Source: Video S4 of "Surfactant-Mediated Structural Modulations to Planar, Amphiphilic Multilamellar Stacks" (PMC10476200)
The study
A cell-free system. The authors mix the bilayer-forming, water-insoluble phospholipid POPC with a water-soluble, micelle-forming zwitterionic surfactant (DDAPS or O-Lyso-PC) at many molar ratios, dry the mixtures onto flat solid supports, and study how they organise when hydrated. Most of the work uses water vapour (98% relative humidity), with X-ray diffraction, fluorescence microscopy and atomic force microscopy.

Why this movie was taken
It belongs to a set of nine in which dried films receive bulk liquid water instead of vapour. Here the film is POPC:DDAPS at a 1:3 molar ratio on borosilicate glass; 10 µL of deionized water is placed directly on top. Single-panel brightfield view, 20X air objective, inverted microscope; no fluorescent dye, so grey levels are only optical contrast. White bar 20 µm. No clock is printed, and the frame interval and the moment of water addition are not stated.

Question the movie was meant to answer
What, if anything, happens to the appearance of the dried 1:3 mixture when liquid water contacts it, where, and over how many frames?

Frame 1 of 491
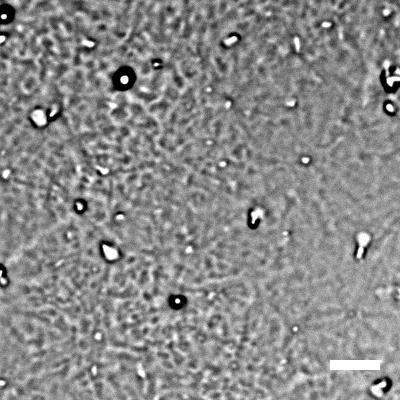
The system is a dried film of two amphiphiles that prefer different assemblies in water. POPC, with two chains, packs into flat bilayers and barely dissolves; DDAPS, with one chain and a bulky zwitterionic headgroup, favours curved micelles and exchanges readily with water. In other phospholipid-surfactant systems, enough surfactant breaks bilayers into mixed micelles, while dilution draws surfactant out and lets bilayers re-form. At three DDAPS per POPC, liquid water could therefore dissolve the film, swell it into lamellae or vesicles, or extract the DDAPS and leave a POPC-rich residue. Water vapour can hydrate headgroups but offers no bulk volume into which surfactant can escape; the droplet does.

The film now looks intact and probably still dry, although one frame cannot prove that water has not arrived. Its amphiphiles are spread unevenly: a mottled, micrometre-scale network covers much of the glass, fading into a smoother region on one side, which suggests differences in thickness or packing. Scattered through it are strongly refracting bodies, some round with a dark rim and bright centre, others angular. The angular ones may be crystallites or thicker lipid-surfactant deposits, the round ones droplets or trapped air; brightfield contrast without dye cannot identify their composition.

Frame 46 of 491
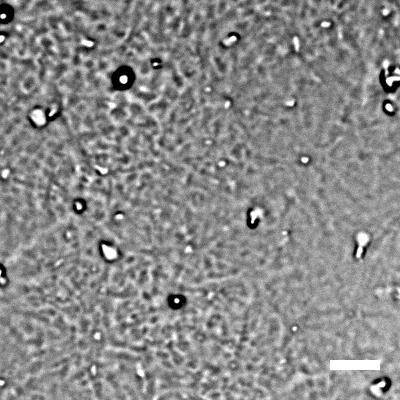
The film has not visibly reorganised: its micrometre-scale network, the smoother region beside it, and the round and angular bodies all keep their shapes and places. The whole field blurs briefly around frame 39, but the same network returns in detail, so this was a passing loss of focus, perhaps from a disturbance of the sample or stage, and not the film dissolving and re-forming.

This persistence suggests that bulk water has probably not yet reached this area. DDAPS dissolves readily, and POPC chains are known to be fluid at room temperature when hydrated, so a film this rich in surfactant would be expected to swell, lose material or coarsen on wetting, with the fine network likely affected early. None of that is seen. A wetted film that resists change, or one that loses DDAPS without altering its optical contrast, remains possible, since the moment of water addition is unknown. The interval serves as a baseline for later changes.

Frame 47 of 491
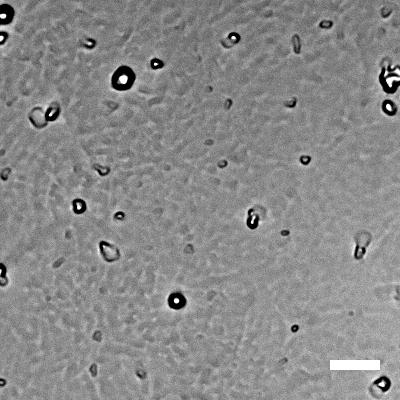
The film probably has not reorganised here; the focal plane most likely shifted. In one frame the micrometre-scale network fades almost everywhere, with no advancing front, while every body keeps its place and approximate footprint. Bright-filled deposits become thin outlines, as weakly refracting objects do near focus, and faint traces of the texture remain. Dissolution would be expected to spread, erode or displace material. Water flooding the film could also suppress the contrast of its surface relief by replacing air with a closer refractive index, so wetting is not excluded.

The sharper view shows that several bodies are composites: a strongly refracting, dark-rimmed part joined to a paler, thin-edged lobe, probably flatter or closer in index to its surroundings. These may be deposits of different thickness or packing, but their composition is unknown. The earlier notes read the network's strength too directly as film structure: defocus probably exaggerated it, so its fading alone cannot signal hydration.

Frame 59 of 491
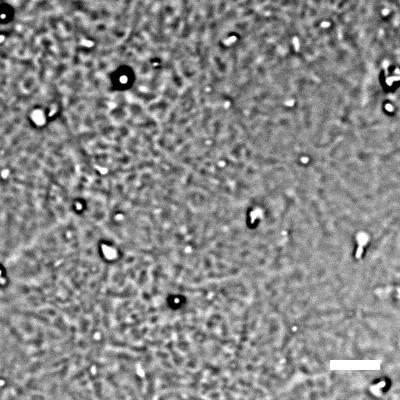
The film still shows no sign of hydrating. It behaves as a thin, transparent layer whose uneven thickness or packing delays light without absorbing much. Its texture nearly disappears around frame 51, then returns over the next few frames as the strong micrometre-scale network, with the smoother region still on the same side. Meanwhile small deposits turn from dark to bright and the pale lobes of the composite bodies fill with light, all without moving, merging or visibly spreading. Contrast that fades, reverses and strengthens across the whole field, with no front, is what a focal sweep through such a layer would produce.

The network's return weakens the wetting explanation left open at frame 47: water that dissolved the film or lastingly matched its refractive index should not let the relief reappear. DDAPS and POPC therefore probably remain in their dried arrangement here, although subtle water uptake or surfactant loss would escape this contrast.

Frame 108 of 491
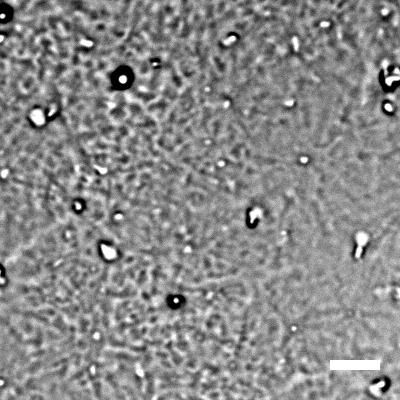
The film is static over these 49 frames: individual meshes of the network, including those beside the large round body, persist, and the round, angular and composite bodies neither swell, shrink, merge nor spread. The smoother region keeps its extent as well. Because focus now stays steady, this is a cleaner test than the earlier intervals, and it strengthens the reading that bulk water has probably not reached this area.

It also says something about the dried mixture itself. Its thickness or packing pattern does not visibly relax or coarsen, so POPC and DDAPS are probably held in a stiff, poorly hydrated arrangement, or one too viscous to flow over this unstated time. Molecular rearrangement or slight uptake of humidity would be invisible here. With focus steady, a later loss of meshes or change in the bodies' outlines would be easier to attribute to hydration.

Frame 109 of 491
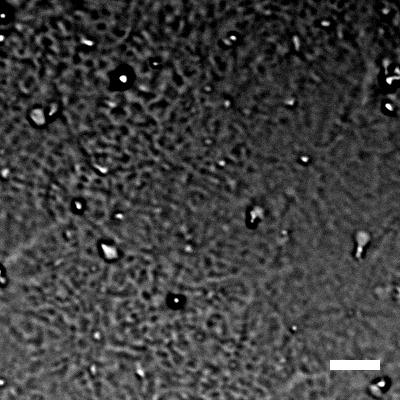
The film itself has not visibly responded; the light reaching it has. In a single frame the whole field darkens, most strongly toward one edge, yet the network keeps its individual meshes and every deposit stays in place with nearly the same outline. Water dissolving or swelling the amphiphiles would be expected to erase or distort that texture, and water filling its relief should weaken the contrast, whereas the meshes remain distinct.

On an inverted microscope the lamp shines from above, so the likeliest cause is something entering that path, probably the pipette or the hanging droplet just before delivery. Partial blocking would also make the light more oblique, which fits the slightly shifted highlights inside several bodies. A droplet already touching the film elsewhere and bending the light cannot be excluded. POPC and DDAPS here therefore probably remain in their dried arrangement, but this may mark the approach of water, making the next frames the critical test.

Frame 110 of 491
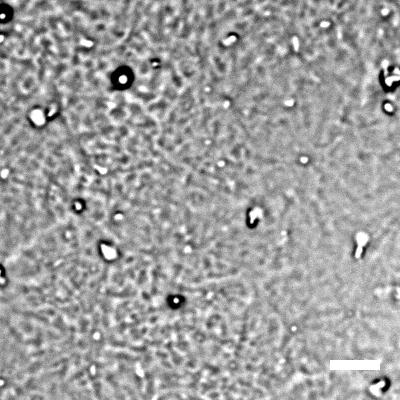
The film comes through the shadow unaltered, so POPC and DDAPS in this area are probably still in their dried arrangement. Full light returns within one frame. The same meshes reappear around the large round body and beside the angular deposit, and the smoother region and every composite body keep their places, with no front, swelling or loss of material.

A darkening this brief supports an obstruction crossing the lamp path, such as a pipette or moving droplet, over any change in the film, which would not be expected to reverse so completely. The deposits' dark rims are now slightly thinner and their bright centres larger and more saturated. Stronger, less oblique light can explain this. Water replacing air around them would also thin the rims, but it should weaken the network's relief too, and that remains distinct. A droplet resting elsewhere on the film, or one that has only just arrived, is still possible.

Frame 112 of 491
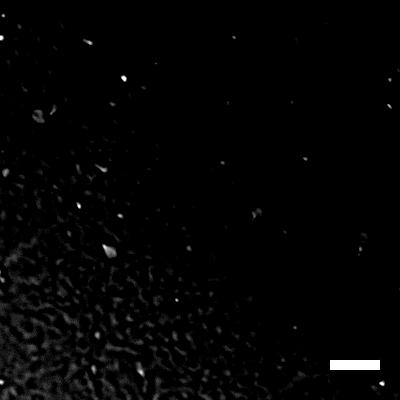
The film is probably still dry and unchanged where it can be seen, while something much larger now blocks or deflects its light. After a slight, even dimming in frame 111 with every mesh intact, most of the field goes nearly black in one frame. Only the corner farthest from the smoother region stays dimly lit, and there the network persists as streaky ridges.

The deposits keep their places: the large round body shrinks to one slightly off-centre glint, as a lens-like body would under narrow, slanted light, and the angular deposit keeps its faceted shape, so it has not dissolved. Dissolving POPC and DDAPS could not absorb this much light, since neither is coloured.

A second, deeper shadow so soon after the first fits a pipette or hanging droplet being positioned overhead. The steep edge of a droplet landing could also throw the light aside, so first contact may be happening now, and wetting in the dark area would be hidden.

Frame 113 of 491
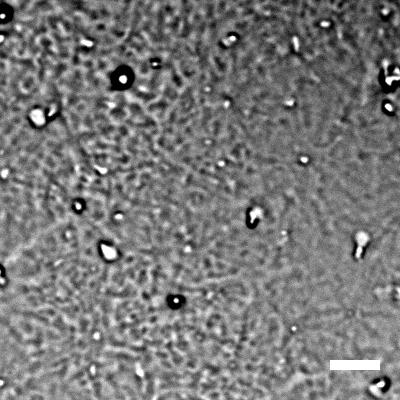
The film has come through the second, deeper shadow without visible dissolution or swelling, so POPC and DDAPS are probably still in their dried arrangement here. Light returns across the field in one frame, and the micrometre-scale network reappears, including ridges that had stayed visible in the dimly lit corner. The smoother region also remains, and the round, angular and composite deposits keep their places, with no front crossing the film.

The large round body again has a broad dark rim around a small bright centre. It therefore still bends light strongly, as expected in air; water around a lipid-surfactant body should reduce that bending and thin the rim. An air bubble trapped under water would look similar, so the rim is not decisive.

The recovery favours a pipette or droplet moving overhead. Relative to the local light level, the network's relief is nowhere weaker than before the shadows and is somewhat stronger on the dimmer side, as more oblique light would make it. There is therefore no sign yet of early water uptake here, although water may already rest elsewhere on the film.

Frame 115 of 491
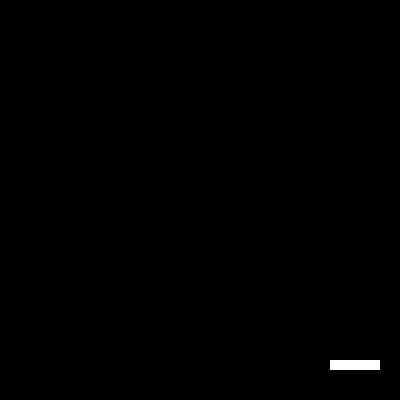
The film's state is hidden in the latest frame, but it was still intact one frame earlier. At frame 114 the meshes around the angular deposit and the large round body match those at frame 113, the dark rims remain broad, and the relief is as strong as it was before the shadows began.

The field then loses all visible light in a single frame, even from the strongly refracting deposits. POPC and DDAPS are colourless, and a film turning cloudy as it hydrated would be expected to scatter some light toward the objective and to develop from somewhere. An overhead obstruction, probably the pipette or its droplet, is likelier, though a landing droplet's curved surface could also deflect the light. Water may therefore be touching the film now, with its first response unseen. When light returns, lost relief or thinner rims around the deposits would point to wetting during the blackout.

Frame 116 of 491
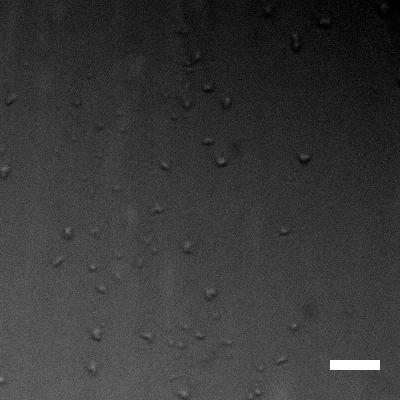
Water has probably reached the film, which has lost its dried structure within the two frame steps since frame 114. As dim light returns, the micrometre-scale network is gone across the field, and neither the large round body nor the angular deposit is recognisable. In their place are scattered, weakly refracting bodies, mostly a few micrometres across. Dimness alone is a poor explanation: in the slanted light of frame 112 the network still showed as ridges, whereas here no relief appears between the bodies. Focus alone is also insufficient, since the sharply focused dry film around frame 47 still showed every large deposit.

Rapid wetting fits a surfactant-rich film, with DDAPS probably dissolving and carrying POPC into mixed micelles too small to see. Water matching the film's refractive index could also hide surviving material.

Most of the more prominent bodies lie, to within a micrometre or two, where small bodies of the same outline sat in the sharply focused dry film. They were therefore there before the water and did not form during the blackout, and the field has not been displaced. The fainter ones have no clear dry counterpart, perhaps because the film's texture hid them. The blackout conceals any wetting front.

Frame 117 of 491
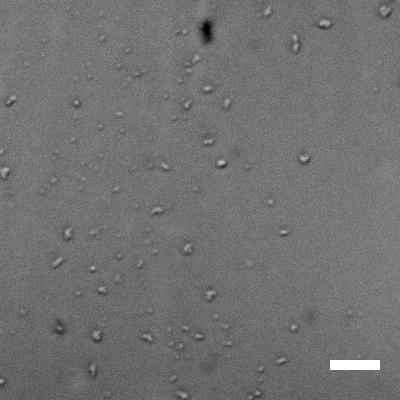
The film's dried architecture is gone, and bulk water now probably covers this area. Nearly even light has returned, yet neither the micrometre-scale network nor the large deposits reappear as they did after the earlier shadows, so dimness can no longer explain the loss. Most likely DDAPS dissolved quickly and took much of the POPC into mixed micelles, which are too small to see here. A thin hydrated layer matched in refractive index is still possible.

The small bodies keep the positions they had one frame earlier, and the prominent ones sit where bodies of the same shape lay in the dry film, so they are held on the glass and survived wetting unmoved. They could be undissolved POPC-rich remnants, or insoluble residue or marks on the glass that the film had covered. The fainter ones now visible were probably hidden by poor light and need not have just formed.

Two darker bodies, one smeared lengthwise, appear where none was evident before. They may be loosened fragments carried by flowing water, though a single frame cannot show their path.

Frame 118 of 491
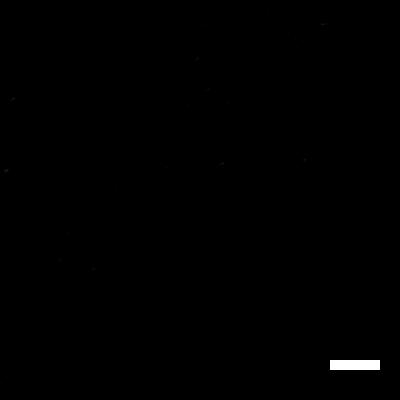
The remnants stay put on the glass while the light is cut again, so the system shows no new reorganisation that can be seen. The field goes almost black in one frame, yet faint glints persist exactly where several of the brighter small bodies lay at frame 117. Those bodies are still there, still differ from their surroundings in refractive index, and have not been swept off, which supports the idea that they adhere to the glass.

The glints on a black background suggest that direct light misses the objective while slanted light scattered by the bodies still enters it, much as in dark-field imaging. A pipette withdrawing overhead or the moving, curved surface of the droplet could do this. A change in POPC and DDAPS is unlikely to be the cause, because dissolved micelles would not darken the field.

Fainter bodies and the two darker ones cannot be followed here, so their loss from view says nothing about dissolution or drift.

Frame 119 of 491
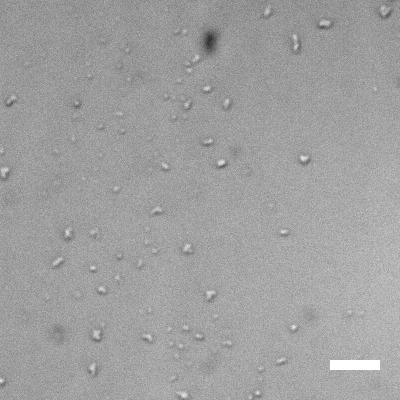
The film's dried structure has not come back, so its loss is probably lasting: POPC and DDAPS have either dispersed into the water or remain as a layer too thin or too well index-matched to see. Full light returns in one frame, as after the earlier shadows over the dry film, but this time there is smooth background and no network. No round vesicles, tubes or swelling lamellae are evident either, which fits mixed micelles at this surfactant-rich ratio, although nanometre-scale assemblies would be invisible here. Pure POPC in a companion movie also loses fine texture on wetting, but its thick patches keep visible edges; here the thick deposits vanish too, so index matching alone is less likely.

The small bodies reappear where the glints of frame 118 lay, strengthening the case that they adhere to the glass. Many are angular, rod-like or multi-lobed, unlike fluid droplets or simple vesicles, and the larger ones keep the outlines they had when dry. Their composition is unknown, but comparable fixed clusters occur under pure POPC, so they may be residue or glass marks unrelated to the mixture.

The liquid above them is moving: the dark, blurred body has shifted by roughly 4–5 µm since frame 117 while the remnants stayed still. The second dark body has hardly moved but has lost about half its contrast, probably by leaving focus or dispersing.

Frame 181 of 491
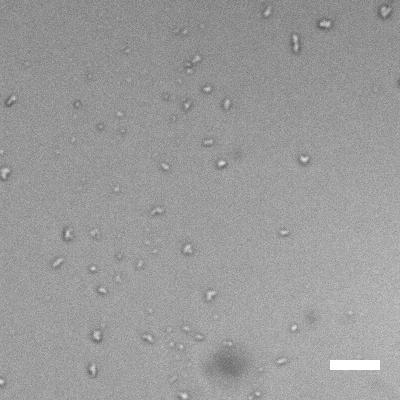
Bulk liquid now evidently lies over the glass and is still moving, because a blurred dark body glides above the remnants without displacing them. From frame 120 it follows a smooth, one-way path that slows from about 3 µm per frame to about 1 µm per frame by roughly frame 155 and then holds that pace, while its shadow broadens and fades. Steady drift that slows fits flow settling after the droplet landed better than Brownian jitter; the fading suggests that the body is also changing height, which would by itself alter its speed in a flow that differs with depth. It is probably a loosened fragment, but the dark body of frame 119 lies about 50 µm from its position at frame 120, so the two may not be the same.

The remnants keep their places, shapes and contrast, the faint ones included, so they neither swell nor visibly dissolve in the surfactant-containing water. No network or vesicles form. Some smudges stay fixed, so they are not freely drifting fragments.

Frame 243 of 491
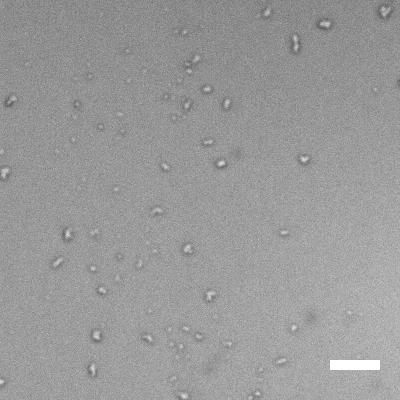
The system has probably settled into its wetted state: the remnants stay attached to the glass while the liquid above them still moves. The blurred fragment glides on in the same direction at about 1 µm per frame, the pace it has held since about frame 155, and the last of its shadow has left the field by about frame 212. The flow has therefore levelled off and not stopped, as residual or evaporation-driven flow would.

The remnants keep their positions and angular or lobed shapes, and their contrast, prominent and faint alike, shows no net loss since the film vanished. Material that neither swells nor dissolves after the film went so quickly is probably poorly soluble residue, marks on the glass or something very slow to hydrate; its composition remains unknown. No vesicles, tubes or network form, which fits POPC staying dispersed in DDAPS-rich micelles, though invisible nanoscale assemblies cannot be identified. A faint, stationary smudge is exposed where the fragment passed, not newly deposited as far as can be told.

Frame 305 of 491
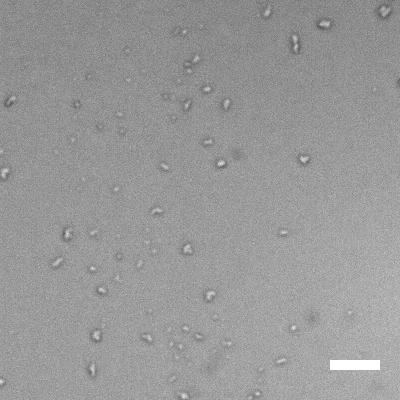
The wetted system holds steady over these 62 frames. The remnants keep their positions and their angular or lobed outlines, and the faint bodies among them only flicker in contrast, with no consistent trend toward growth or loss. This supports the earlier reading that they are attached to the glass and either poorly soluble or very slow to hydrate. Loose particles this small would be expected to jitter or drift in water.

Nothing crosses the field after the fragment left, so there is no tracer to show whether the liquid still flows. The smudges stay equally fixed and blurred, so they may be marks on another optical surface and not part of the sample.

No network, vesicles or tubes appear, and no drying edge enters. The response visible here was therefore confined to the few frames around the blackout. POPC probably remains dispersed with DDAPS in micelles, although exchange between nanometre-scale assemblies, or a thin layer on the glass, would be invisible.

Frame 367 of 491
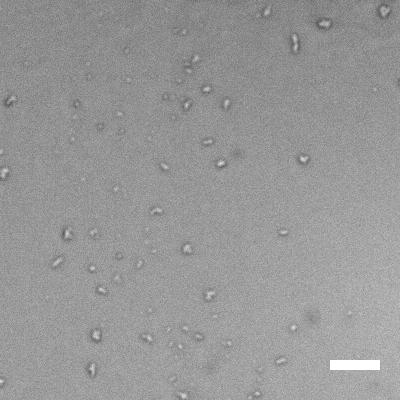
The wetted system stays in the same state: the remnants keep their places and their angular or lobed outlines, and the faint bodies between them flicker without steadily growing or fading. This second long, quiet interval makes gradual dissolution or swelling of the remnants less likely and fits poorly soluble material, or marks on the glass itself.

No vesicles, tubes or renewed film appear. If evaporation is concentrating POPC and DDAPS in the droplet, it has not yet produced visible deposits here, nor has a drying edge arrived. The amphiphiles probably remain dispersed as mixed micelles, although a thin layer on the glass or nanometre-scale exchange would be invisible.

The out-of-focus smudges, including the elongated one among the lower remnants, also keep their position, length and darkness. They show no drifting material and no flow, and are probably marks on another optical surface.

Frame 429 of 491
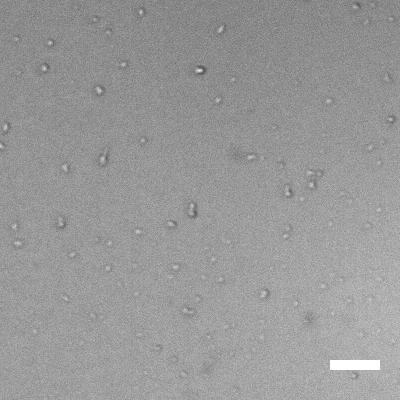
The wetted system has not changed; the operator is probably surveying other areas of the glass, and they show the same cleared state. From about frame 376 the familiar remnants slide away together and are replaced by others, some drawn out along one direction as if moving. A second group then holds its arrangement from about frame 388 to 411, before different ones appear by 419 and 429. Bodies that share a fixed pattern are attached to the glass, not carried independently by flow.

None of these areas contains a network, vesicles or tubes, so the film's loss extends beyond the first site, which fits dissolution into DDAPS-rich mixed micelles. Around frame 398 the remnants turn dark and compact, then bright again in place, as transparent material does through focus. They are therefore colourless and refracting, and their brightness at any moment says little about composition.

The smudges stay put while the remnants change, so they belong to the optics.

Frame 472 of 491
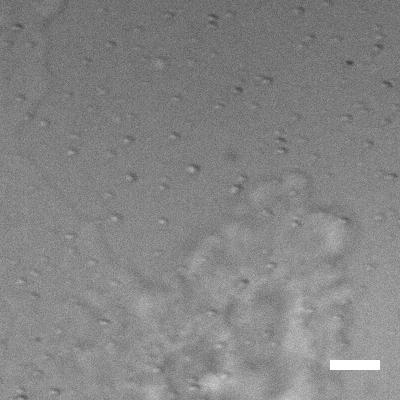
Not all of the amphiphile has dispersed to below visibility. As the survey of the glass continues, with new sets of remnants in each view and streaking at frames 464–465 consistent with stage travel, the cleared state gives way to visible material. At about frames 461–463 a faint granular texture fills one corner, and from about frame 466 a faint layer of lobed, rounded patches appears, ending at a sinuous edge beyond which the background is smooth. A cloudy, lobed mass enters at the field's border from about frame 466 and at frame 472 fills much of the view, tens of micrometres across, with the sinuous edge running into it. Because the field moved, this material was probably found here, not formed during this interval.

Small bodies stay sharp within the blurred mass, so it lies out of their plane, probably above the glass: perhaps a swollen piece of film or a POPC-rich aggregate with DDAPS still leaving it, and the fainter layer may be thinner material of the same kind. Thicker deposits would hydrate more slowly, and local dilution of surfactant could favour bilayers, but no vesicles or lamellae are resolved. The dimmer, one-sided light suggests the droplet's edge may be near, where flow could gather material; a feature on the droplet surface is also possible.

The clearing seen through frame 429 therefore does not hold everywhere.

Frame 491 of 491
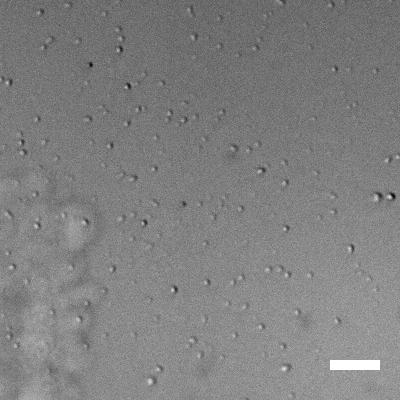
The cloudy mass probably persists as undispersed or re-formed amphiphile beside a film that has otherwise largely lost its visible structure. The stage carries it sideways with the surrounding remnants until frame 479, blurring them at frame 478. The mass and the remnants travel the same distance, about 78 µm, and agree to within a micrometre, so it belongs to the sample, not to the fixed optics, and behaves as anchored material; a loose piece in the liquid would be expected to lag or swirl.

Over the last dozen frames, with the stage nearly still, its lobes neither visibly spread nor dissolve. It stays blurred beneath sharp remnants, consistent with swollen material or a POPC-rich aggregate rising above the glass. In the 1:2 film of the same set, similar blurred, lobed clouds contain resolvable vesicles, so swollen bilayers are plausible here, though none is resolved. Material on the underside of the glass remains possible.

Overall, the dried film vanished around the blackout at frame 115, most likely through DDAPS-driven dispersal of POPC into mixed micelles. Small bodies and local masses remained, without resolvable vesicles or tubes; the micelles themselves are inferred.

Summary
POPC favours flat bilayers, while DDAPS forms water-soluble micelles; with three DDAPS per POPC, water is expected to disperse both as mixed micelles. Through frame 114 the dried film kept its micrometre-scale network and its round, angular and composite deposits; only focus and overhead light changed (shadows at 109 and 112). At 115 the view went black, probably as the pipette or droplet arrived. By 116 the network and large deposits were gone, and the return of full light at 119 did not restore them. A fragment gliding above the glass from 120 until about 212, slowing from about 3 to 1 µm per frame, shows moving liquid.

Most of the prominent small bodies seen after wetting match bodies of the same place and outline in the sharply focused dry film around frame 47, so they predate the water and the field was not displaced. They held their places and contrast until the stage moved, around 376. Other areas also lacked a network, but faint textured and lobed material appeared from about 461, and a cloudy mass filled much of the view at 472 and persisted to 491. Neither micelles nor vesicles were resolved.

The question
Yes: the dried mixture loses its visible structure almost at once. The network and large deposits are present at frame 114 and absent at 116, so the change takes at most two frame steps, and 117 and 119 confirm it in better light. It happens across the whole field, with no front seen, though the blackout at 115 could hide one. Small bodies remain at their original places through 367, and later views show the same cleared background until about 461, where faint layers and then the cloudy mass come into view.

The movie answers clearly what changes and where, but timing only partly: frame interval and exact contact are unknown. Dissolution into mixed micelles is the likeliest cause, but is inferred. Wetting alone lowers contrast: in the pure POPC movie fine texture also fades, though the edges of thick patches remain. Fast-equilibrating surfactants are known to solubilise other phospholipid bilayers in well under a second [PMC10035035], so so rapid a loss is plausible.

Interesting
Water removes deposits selectively. The large round and angular bodies vanish, while many smaller ones persist exactly where they lay when dry. The survivors could be POPC-rich or slow to hydrate, but fixed angular clusters also occur in the pure POPC and 1:4 movies, so dust, residue or glass defects now look likelier. I am confident of the matching positions, not of the composition. Separate lipid and surfactant labels, Raman microscopy and a bare-glass control would test this.

No swelling stage, such as outgrowing lamellar tubes or vesicles, appears before the film is lost. DDAPS may disperse POPC before bilayers can grow, but the blackout could hide a brief intermediate; confidence is moderate. Faster imaging with side-delivered water, across mixing ratios, plus scattering for micelles, would test it.

The cloudy mass persists where the film has otherwise largely cleared, and it moves rigidly with the remnants, so it is probably anchored. It could be swollen, POPC-rich material, perhaps bilayers re-formed as surfactant is diluted locally; in another phospholipid-amphiphile mixture dilution does turn micelles into vesicles [PMC10433524], and the 1:2 movie shows lobed clouds with clear vesicles. Material on the underside of the glass is not excluded. Confidence is low to moderate. Focus stacks, polarised light and fluorescent lipid would locate and identify it.

